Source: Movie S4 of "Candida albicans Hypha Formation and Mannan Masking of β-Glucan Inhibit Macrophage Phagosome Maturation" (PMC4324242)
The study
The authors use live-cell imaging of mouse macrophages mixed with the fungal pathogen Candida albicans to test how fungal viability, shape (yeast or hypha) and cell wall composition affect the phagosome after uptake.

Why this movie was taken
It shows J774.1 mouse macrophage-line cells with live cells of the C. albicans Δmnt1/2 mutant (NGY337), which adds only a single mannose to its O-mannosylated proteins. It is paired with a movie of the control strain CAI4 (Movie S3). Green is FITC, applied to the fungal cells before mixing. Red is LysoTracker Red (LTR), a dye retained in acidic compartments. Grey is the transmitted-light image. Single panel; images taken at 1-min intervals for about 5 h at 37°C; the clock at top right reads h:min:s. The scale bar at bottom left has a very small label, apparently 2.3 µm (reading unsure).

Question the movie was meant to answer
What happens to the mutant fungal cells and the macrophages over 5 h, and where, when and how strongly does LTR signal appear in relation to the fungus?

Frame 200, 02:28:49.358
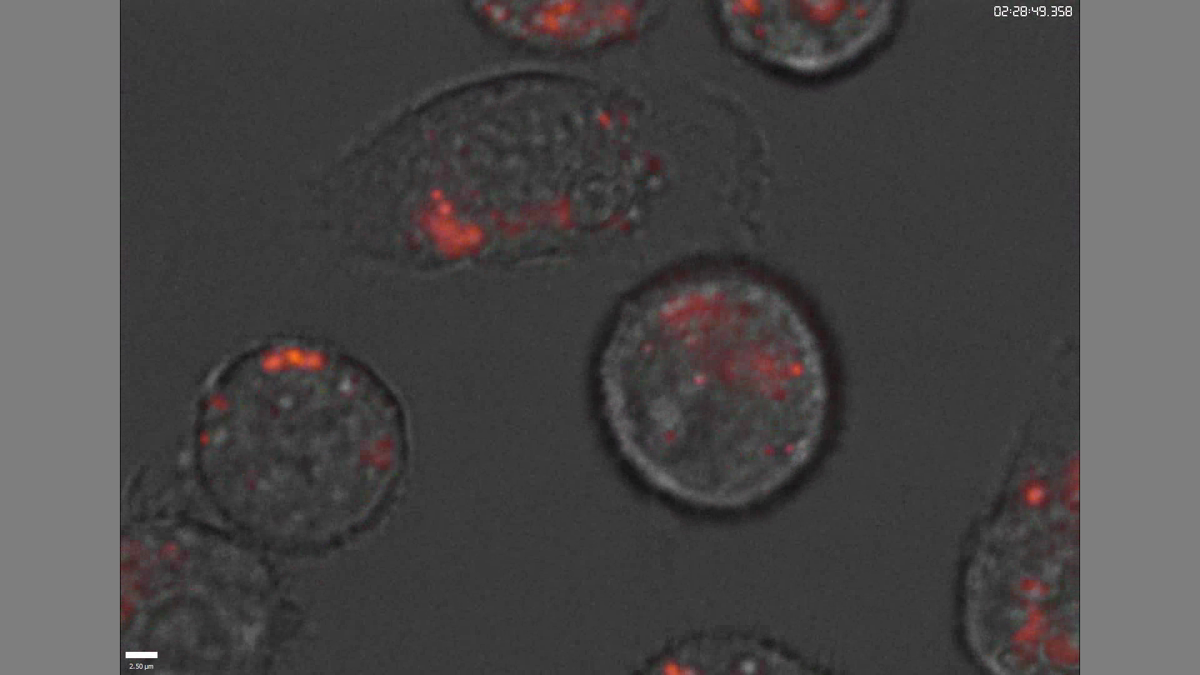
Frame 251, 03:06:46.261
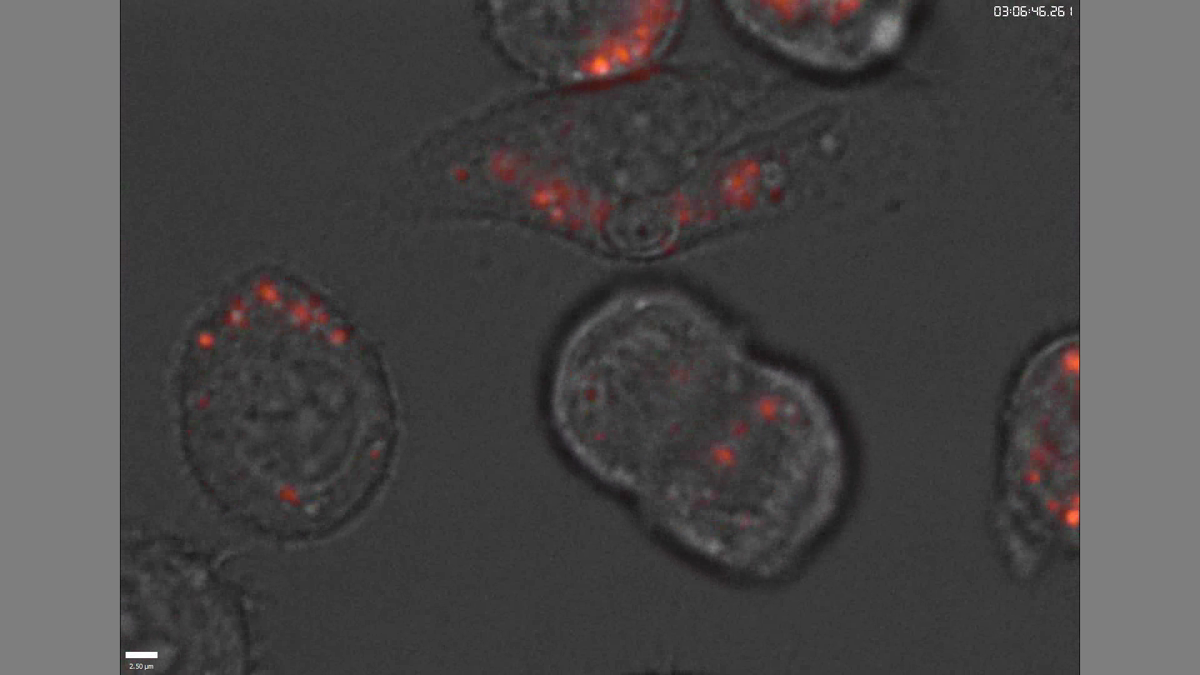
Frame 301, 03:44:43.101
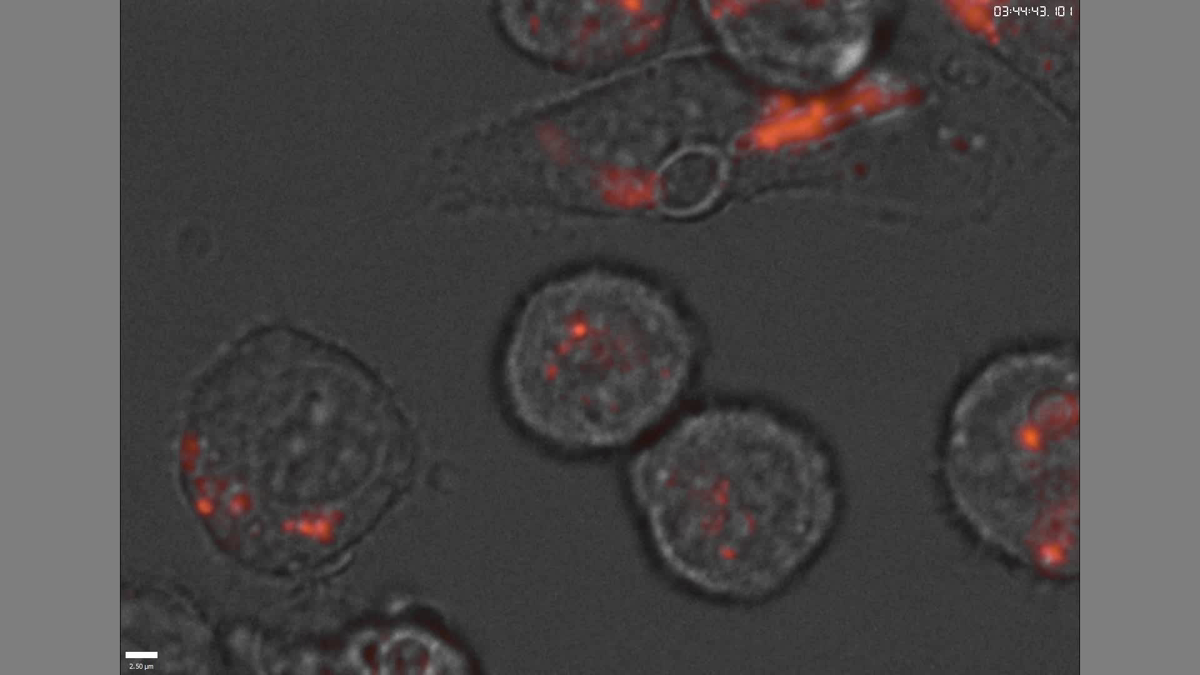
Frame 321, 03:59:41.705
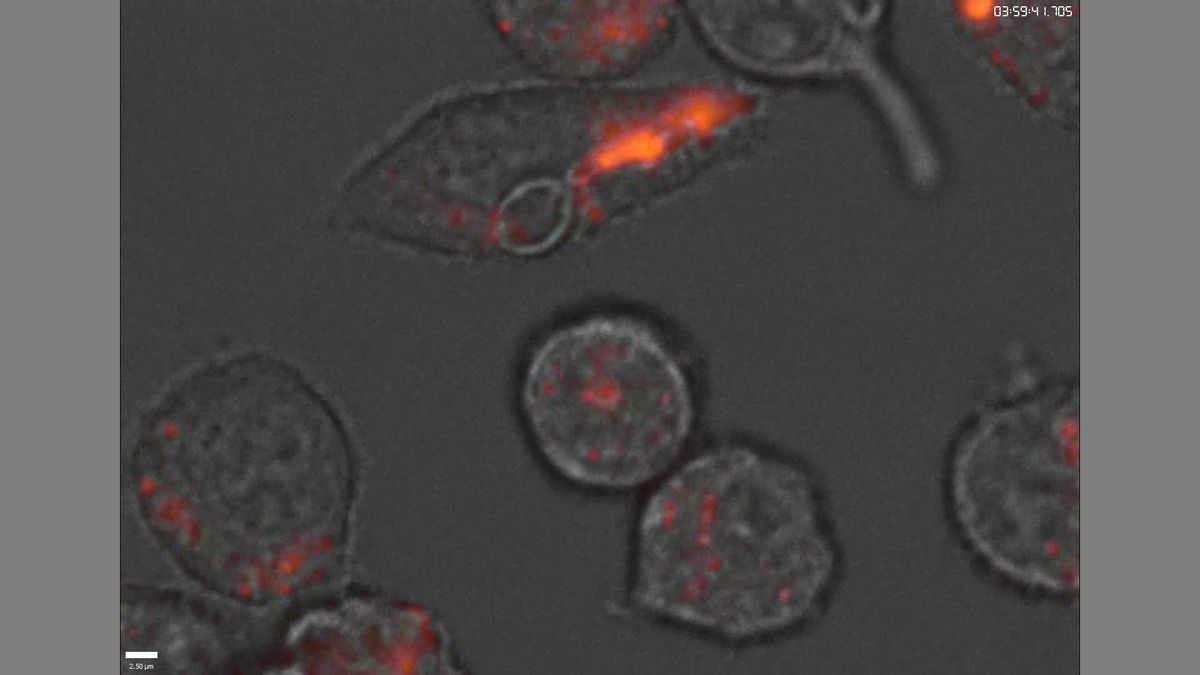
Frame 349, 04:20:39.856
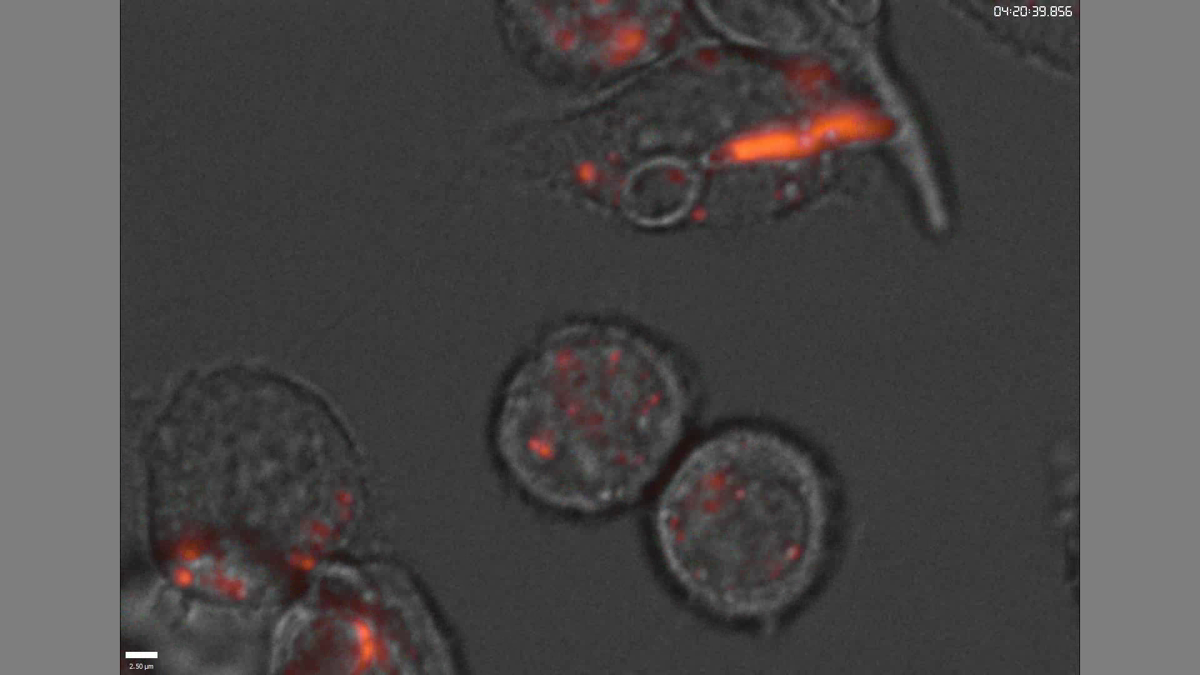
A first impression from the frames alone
Captured hypha stops lengthening, then becomes strongly LTR-positive while its mother yeast stays LTR-poor. Seen: the tube is LTR-negative while it extends (to about 3:20-3:25). From about 3:32 LTR dots its path, then forms a continuous bright rod by 3:38-3:44, while the round mother never gains a stable ring. Capture was by about 0:34, so strong LTR came roughly 3 h later and only on the hyphal part. Inference: either the phagosome around the hypha acidified late and regionally, or the hyphal cell became permeable to dye as it died. In both cases yeast and hypha of one fungus differ sharply. This speaks directly to whether truncated O-mannan permits late acidification of hypha-containing phagosomes.

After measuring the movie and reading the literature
Trapped fungal filament stops growing, fills with dye
In one mutant fungal cell inside a macrophage, a filament stops lengthening and within minutes takes up a dye for acidic compartments along its length while the yeast cell it grew from stays nearly dye-free; the original paper already pictures and describes the stained filament, and whether the dye is around it or inside it is not settled.

What is missing comes first: there is no z-stack, death dye, fungal reporter or bafilomycin test, so whether the dye lies inside the hypha, and whether that hypha died, is untested.

What is seen is clear but rests on one fungal cell. A Δmnt1/2 yeast captured at about 0:34 extends a tube inside its macrophage. Mother-to-tip distance rises from 14 µm at 2:50 to 18 µm at 3:11, slows, and is level near 19-20 µm from about 3:30. LTR is confined to puncta until then. At 3:32 the smooth tube turns dark and beaded; over 3:33-3:39 LTR comes to cover nearly all of it, and the mother stays almost dye-free in this plane. Stop and dye gain lie within minutes, so their order is not firm. An earlier rod from the same yeast, about 1:17 to 2:00, faded before this hypha emerged. The count is 1 of 2 scorable hypha-bearing cells: the other hypha, upper right, lengthens to the end without a rod. The CAI4 control movie shows no comparable interior rod.

The event is in the source paper. FIG 2B is this cell, with intense LTR around each hypha and no further growth of either by 5 h.

For cause, I give dye entry into a dying compartment about 50%, an LTR-positive sleeve 35%, and crowded lysosomes 15%. Before saturation, most of the tube shows a filled profile, while halos around small yeasts in this movie can be resolved as rings; a focus jump at 3:32 is not supported. Against this, the mother's contrast falls as the rod rises, frames 288-290 show dye beside the tube, distal blocks dip slightly, and a shell with enough blur would also look filled. The rod fades at the end, and phagosomes around hyphae can lose and regain acid (PMC6134096).

The nearest opened paper, PMC11482207 from the same group, reports LTR entry together with growth arrest, refractive change and GFP loss, scored per hyphal compartment. It already accounts for a stained hypha on an unstained mother. What is left as new is at most one unproven example in this mutant, which says nothing about how often the paper's LTR-positive hyphae are permeable.

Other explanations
(1) Late LTR-positive phagosome sleeve around a hypha, alive or not (the paper's wording, 'around'): about 35%. For: puncta and flanking peaks precede the rod; first rod fades and growth follows; phagosomes can lose acid and re-acidify (PMC6134096). Against: no central dip in most blocks at 292-294, refractile change, no ring around the mother.
(2) Lysosomes crowded into the narrow cell end, over or beside the tube: about 15%. For: flank signal reaches 40, vesicles lie alongside, no tube wall is clear under the first rod. Against: the outline follows the tube segments for over an hour.
(3) Global brightness artefact: rejected for the onset. Across frames 290 to 294 two neighbour regions stay flat (2.3 to 2.2; 2.0 to 2.5) while the rod almost triples. My earlier statement that neighbours keep their level was too broad: the left region rises to 7.9 by frame 371, as LTR-bright cells enter it. Growth out of plane is not excluded.

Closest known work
Nearest: PMC11482207 (opened; 2024, same group). Same: hyphal compartments become LTR-permeable with growth arrest and refractive change (plus GFP loss), scored per compartment, so one part of a filament can stain alone. Different: wild-type SC5314 or GFP strain, peritoneal macrophages, with a viability reporter. Left as new: at most one Δmnt1/2 case, without a viability marker.
PMC4324242 (source, opened): same event, read as LTR around the hypha.
PMC6134096 (opened, passages): growing hyphae rupture phagosomes, with transient pH loss and recovery; not hypha-only dye.
PMC5897098 (abstract only): separated membrane domains in unsealed phagosomes.
PMC8053999 (opened, searched for LysoTracker, permeable, compartment: no match).

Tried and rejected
Frame check: near-duplicate frames, mostly every fourth, with a short irregular run near frames 319-332; no effect on the 3:30-3:40 onset. Elongated bright objects, every third frame of S3 and S4: longest 220 and 177 px for the two S4 rods; S3 hits 80-108 px, all at field edges. Display scaling may differ, so intensities were not compared between movies. Halo, shell-model, saturation, neighbour and focus tests: mixed, given above; the halo fit at frame 152 and the wider S3 ring do not test a 1-µm tube. First hypha in transmitted light: walls not clear, no tube left of the mother after 2:50, so that rod as a hypha rests on the paper. Four literature searches.

